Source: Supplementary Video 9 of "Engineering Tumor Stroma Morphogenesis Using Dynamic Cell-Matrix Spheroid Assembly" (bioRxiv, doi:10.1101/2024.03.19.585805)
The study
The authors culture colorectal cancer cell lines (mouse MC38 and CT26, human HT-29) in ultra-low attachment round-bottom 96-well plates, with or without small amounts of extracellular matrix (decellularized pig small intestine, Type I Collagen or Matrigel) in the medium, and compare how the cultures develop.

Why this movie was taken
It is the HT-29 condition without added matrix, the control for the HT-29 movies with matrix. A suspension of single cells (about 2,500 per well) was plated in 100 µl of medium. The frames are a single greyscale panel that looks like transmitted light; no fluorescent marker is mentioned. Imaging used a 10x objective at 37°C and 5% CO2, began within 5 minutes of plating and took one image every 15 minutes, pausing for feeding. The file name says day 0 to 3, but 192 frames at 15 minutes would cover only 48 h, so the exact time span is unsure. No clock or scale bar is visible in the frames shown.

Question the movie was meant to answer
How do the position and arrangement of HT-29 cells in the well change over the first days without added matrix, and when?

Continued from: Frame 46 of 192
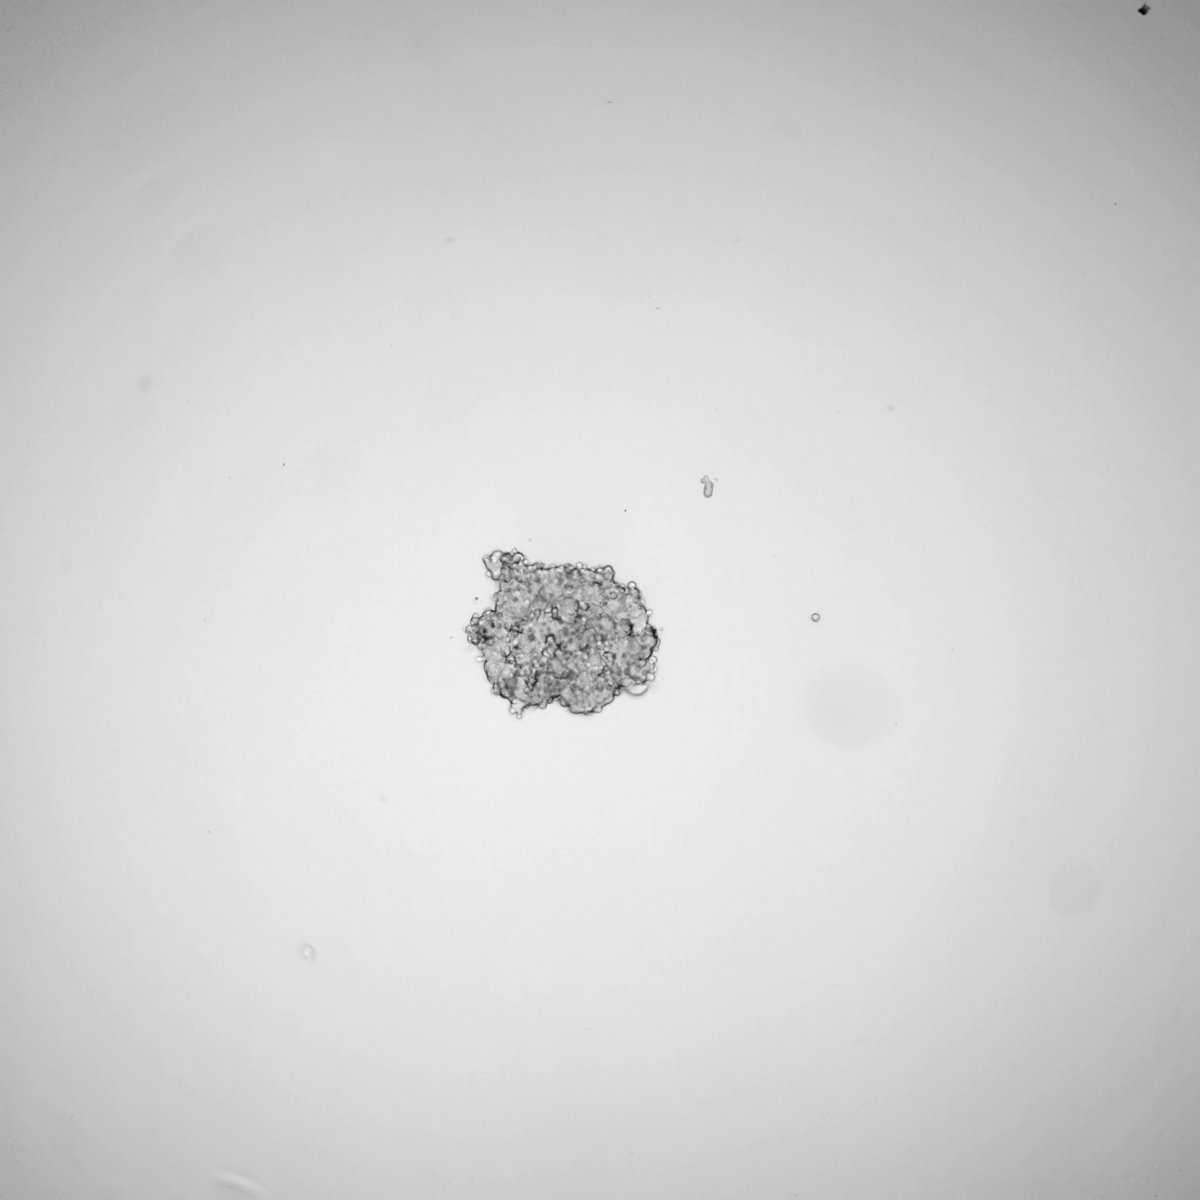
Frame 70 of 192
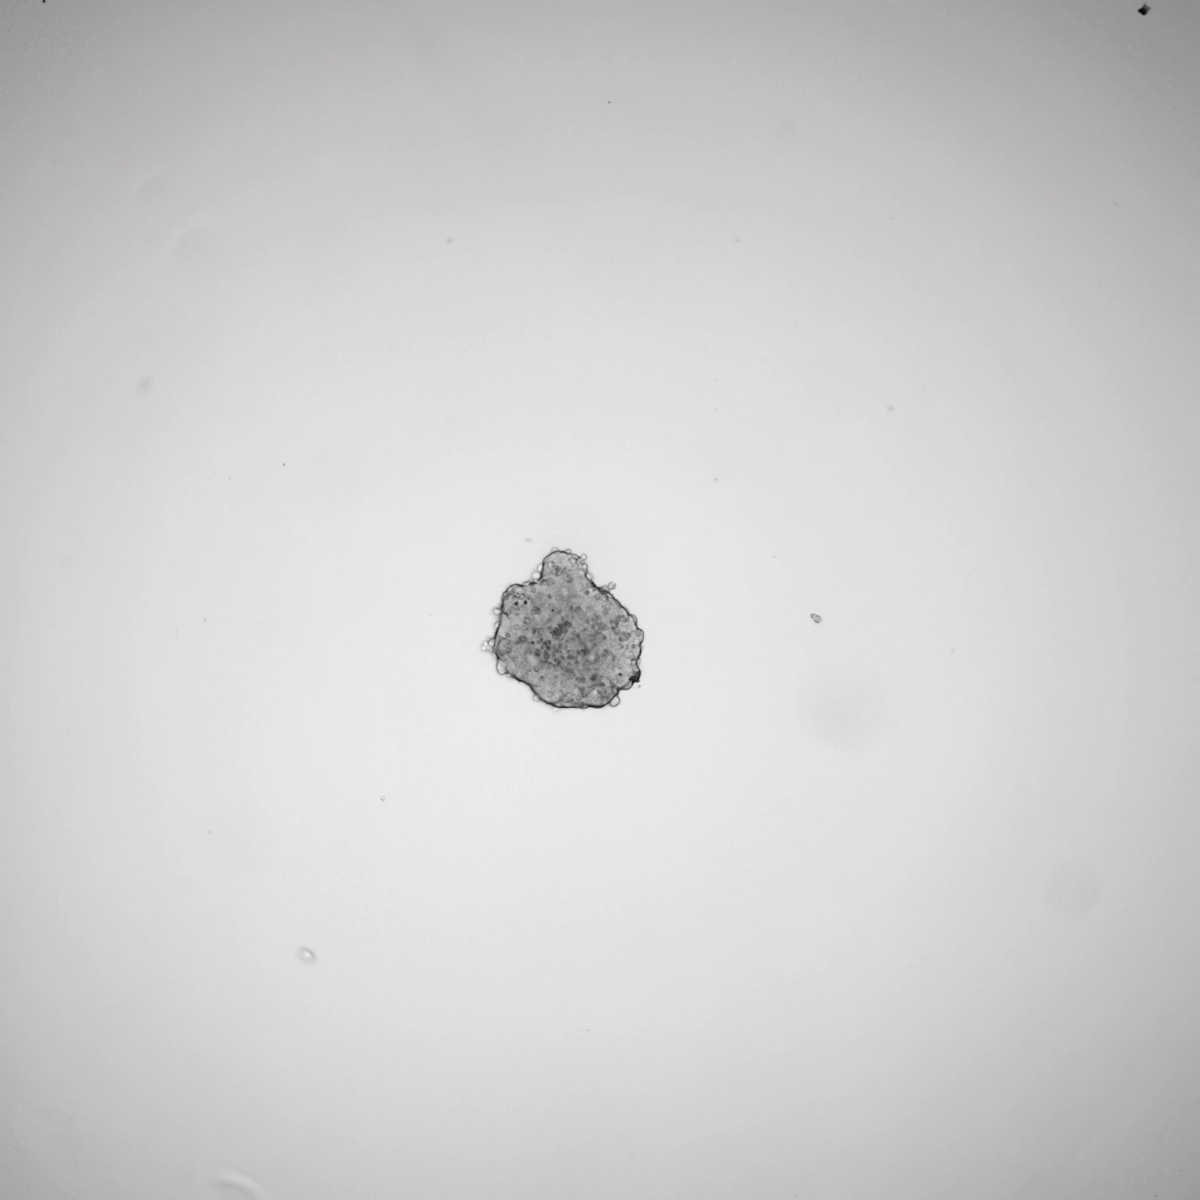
The HT-29 aggregate is consolidating into one compact tissue-like mass while its contraction slows. Over a nominal 6 hours its projected area falls by roughly a quarter, mostly in the first 3 to 4 hours. Round outlines fade, a smooth rim forms and the centre darkens, so cells are probably tightening E-cadherin contacts and stacking into a thicker core under cortical tension. The torn-edge clump becomes a smooth lobe but persists, so this tension has not yet rounded the mass.

The lobe and other rim features swing back and forth together, with a net turn. The aggregate therefore moves as a coherent, largely unattached body, perhaps driven by fluid motion. Small round cells or blebs remain on its surface; some may be dying or poorly incorporated.

The aggregate also gains cells by contact. The satellite cluster stretches into a chain of distinct cells, then about 3.25 hours in leaves its place and appears against the aggregate's rim within a single step. One step later no separate chain remains and the rim there is smooth again. So fast a journey suggests sliding or rolling down the slope rather than crawling, and so quick a loss of outline suggests the new cells adhered and flattened, or slid over or under the mass.

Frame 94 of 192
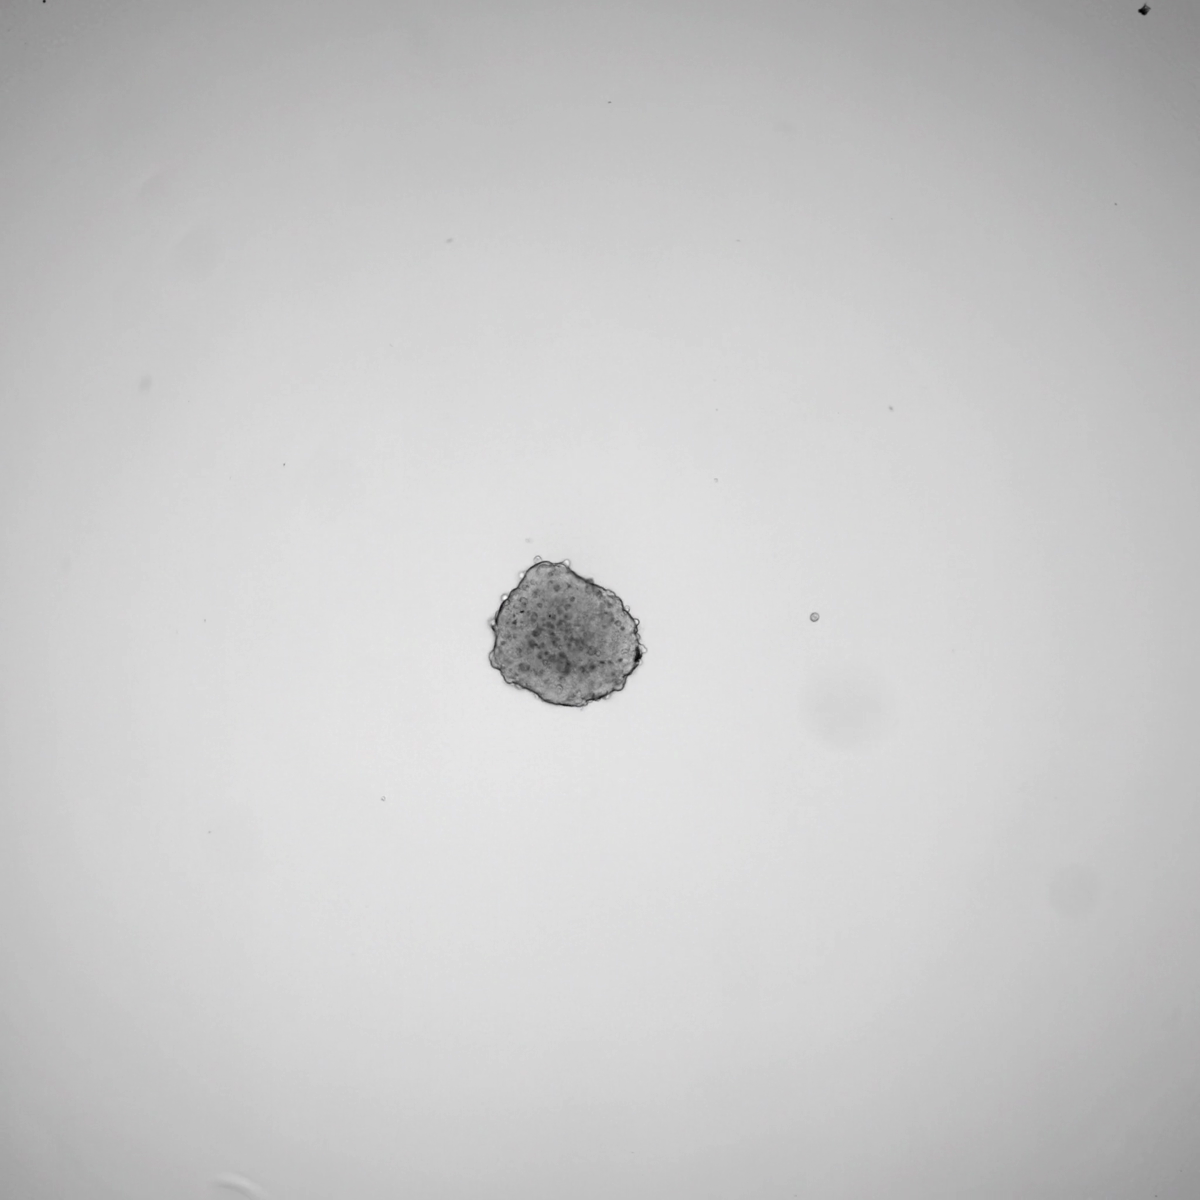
The HT-29 aggregate has largely stopped contracting and is now rounding up, taking in the lobe left by the earlier tear. Over a nominal 6 hours its overall width barely changes, while the notches on either side of the lobe fill, its neck broadens, and its tip draws in slightly. By the end only a blunt shoulder remains. Most of this happens in the first 4 hours.

Such slow flattening of a bulge resembles liquid-like cell aggregates in other work, where cadherin adhesion and cortical tension minimise exposed surface as cells rearrange. That is probably happening here, although tilting of the lobe could contribute. The interior keeps darkening relative to the surrounding medium, which suggests a thickening mass, and cell division could be offsetting further compaction.

Round cells or blebs still stud the rim, so surface integration is incomplete. The mass keeps rocking slightly, still unattached. About 1.5 hours in, the last cells of the group on the outer slope leave, a clump of about three cells appears partway to the aggregate in that same step, and it is gone by the next. It has probably joined, though contact itself is not caught. The other isolated cell stays outside.

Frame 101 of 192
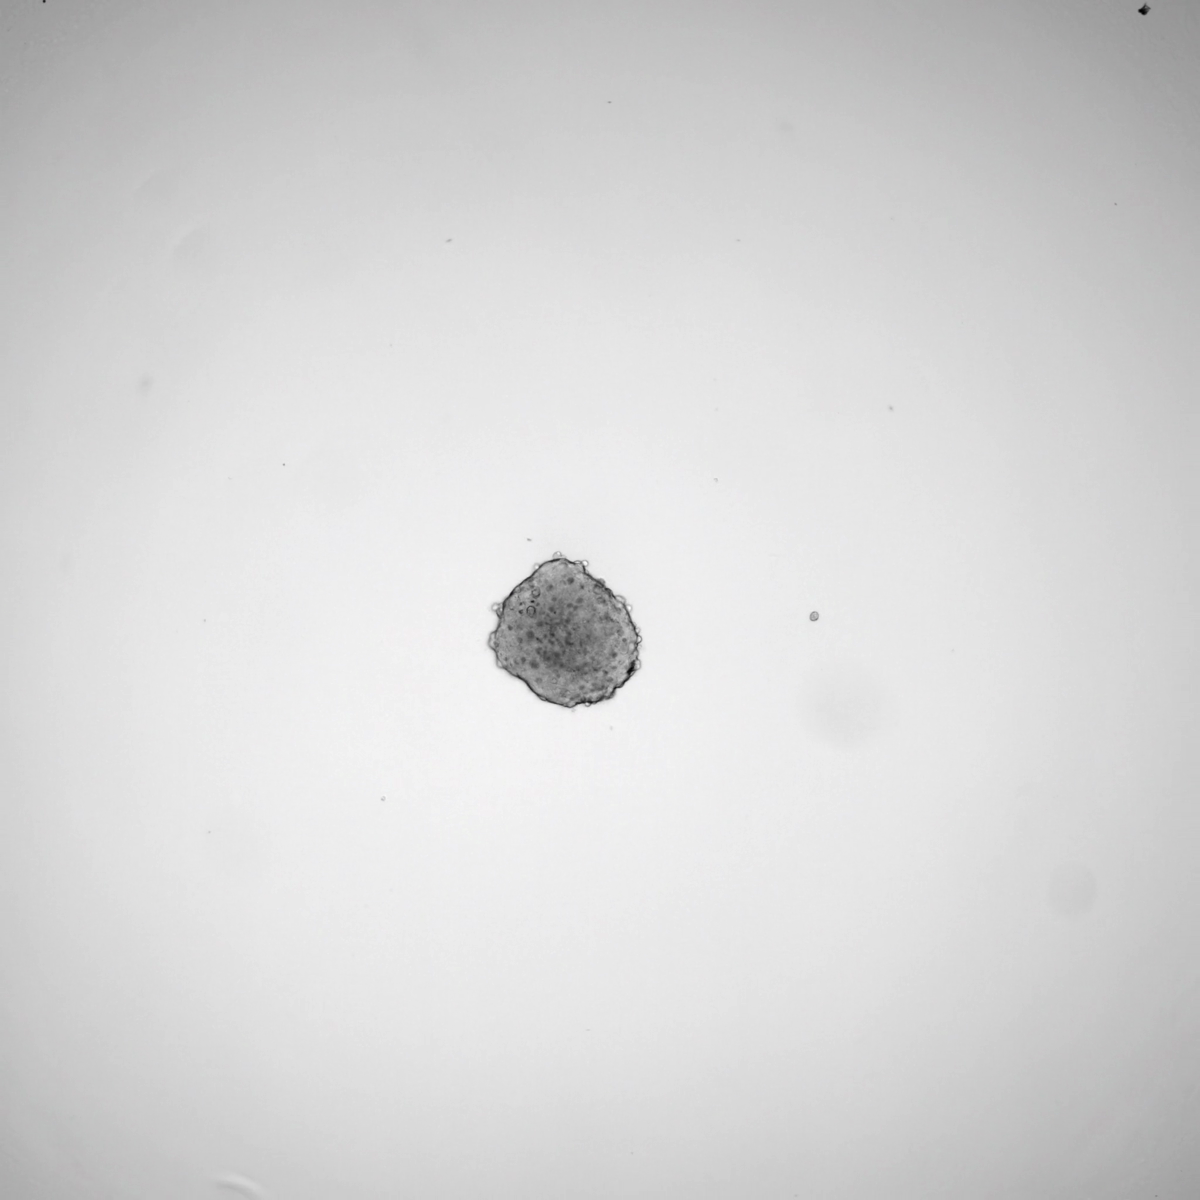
The HT-29 aggregate now holds its size and shape. Over a nominal 1.75 hours its outline barely changes and the blunt shoulder persists, so the rapid phase of contraction and rounding appears to be over. Cadherin adhesion and cortical tension are probably close to balance with the packed cells' resistance, although growth could be masking slight further tightening.

The mass turns by roughly ten degrees, mostly in the first 45 minutes: a dark rim spot and the shoulder shift around together, as expected for one coherent, unattached body. Fluid motion or uneven settling could drive this.

Its surface is more active than its shape. Clear, round bodies remain along the rim, and others become distinct over the face near the shoulder, then change in size and clarity within 15-minute steps. Such fast turnover suggests blebbing, perhaps from dying or poorly incorporated cells, but rounded cells, vacuoles or rotation into focus could also explain it.

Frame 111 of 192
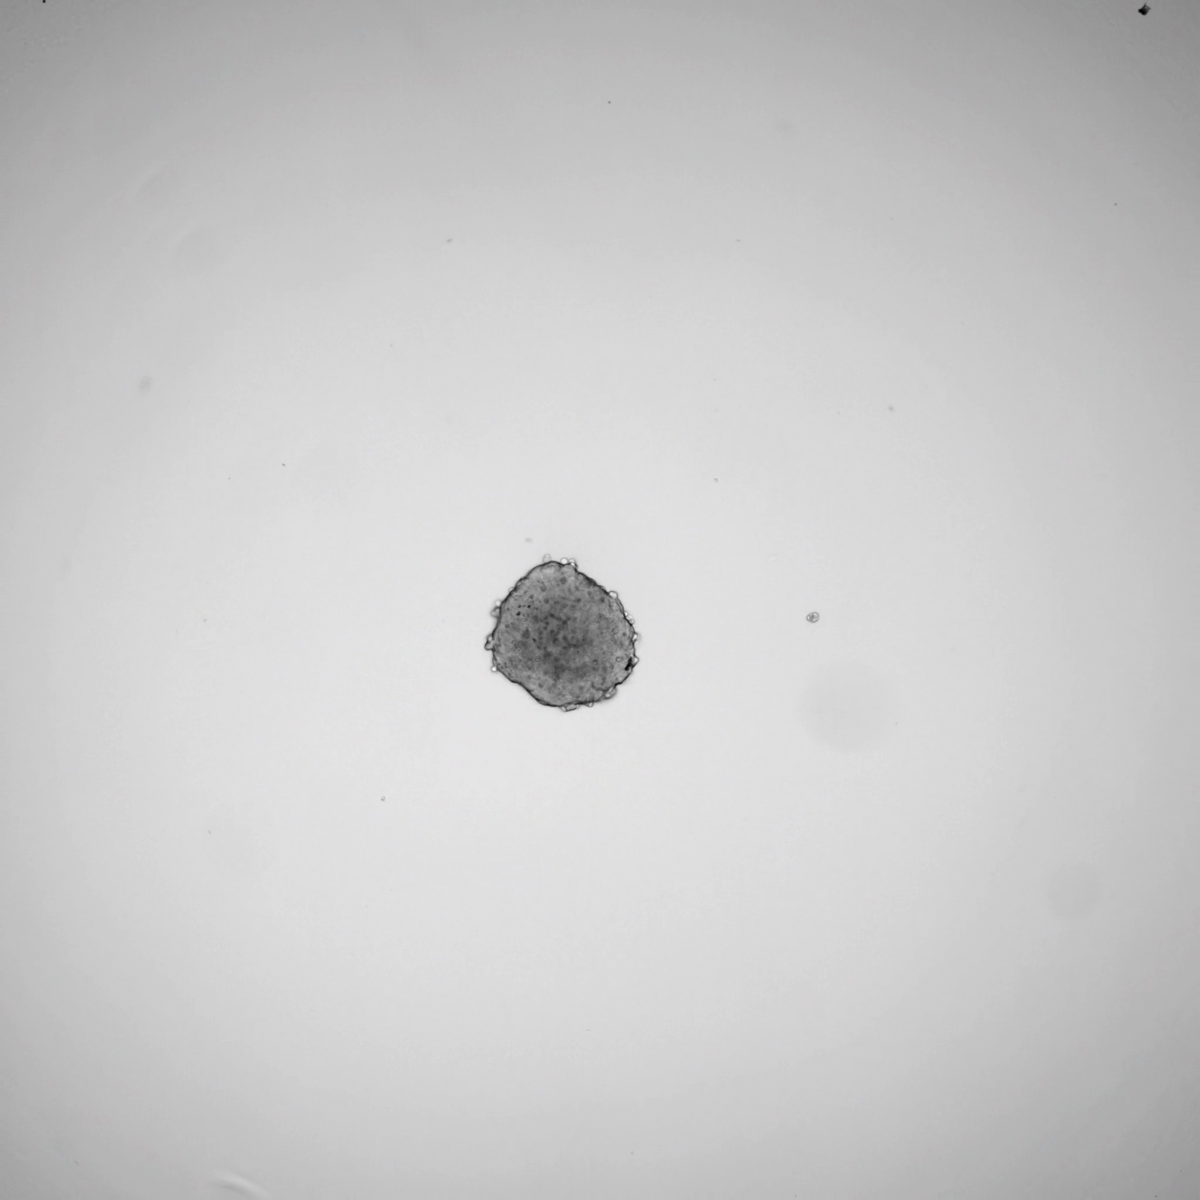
The HT-29 aggregate remains at a mechanical plateau in outline: over a nominal 2.5 hours its width and rounded, slightly angular outline barely change. Cells probably still exchange places and divide inside it. The whole mass rocks by a few degrees either way with little net turn, the dark rim spot and the blunt shoulder moving together, so it is still a coherent, unattached body.

The interior nevertheless transmits less light than before, even relative to the medium around it, so dimmer illumination is not the whole explanation. The mass is probably thickening slowly while its width holds, although denser packing could also darken it.

Its surface changes more. The clear round bodies on the face near the shoulder shrink or fade over roughly the first 1.75 hours, leaving small dark specks, while those along the rim persist and shift. Their slow loss makes rapid blebbing a weaker explanation for these bodies; vacuoles closing, cells being absorbed or shed, or drift out of focus fit as well.

The isolated cell stays apart but is not inert: within the first hour or so a smaller, clear body bulges from one side and persists. It could be a bleb, a vacuole or a small daughter cell.

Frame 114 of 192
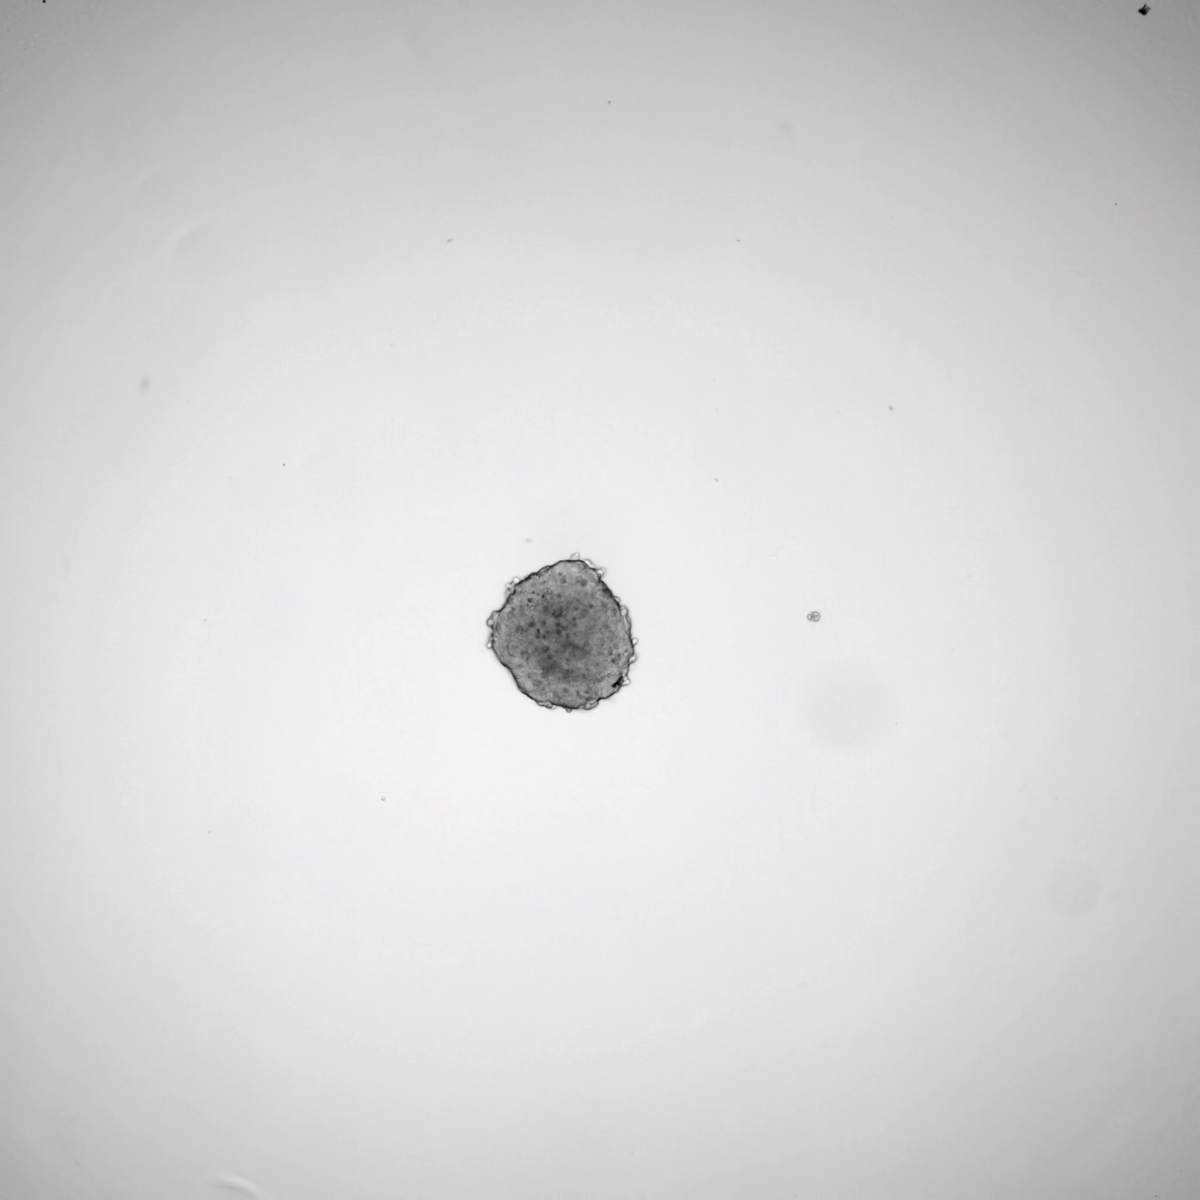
The HT-29 aggregate stays at its mechanical plateau and moves only as a whole. Over a nominal 45 minutes its width holds steady, while the angular corner and the dark rim spot swing round together by about 15 degrees. Nearly all of this turn falls within a single frame step, with almost none before or after. The round bodies along the rim travel with it, so they are held to the surface rather than floating loosely beside it.

So abrupt a turn, with no change of shape, points to an outside nudge or a slip to a new resting position on the low-adhesion surface, rather than cells crawling. A feeding disturbance is possible, but the isolated cell hardly moves, which argues against strong stirring.

Dark specks toward the centre become more distinct at the same step. A slight roll or focus shift probably exposed them; newly dying cells are possible, but nothing here demonstrates death.

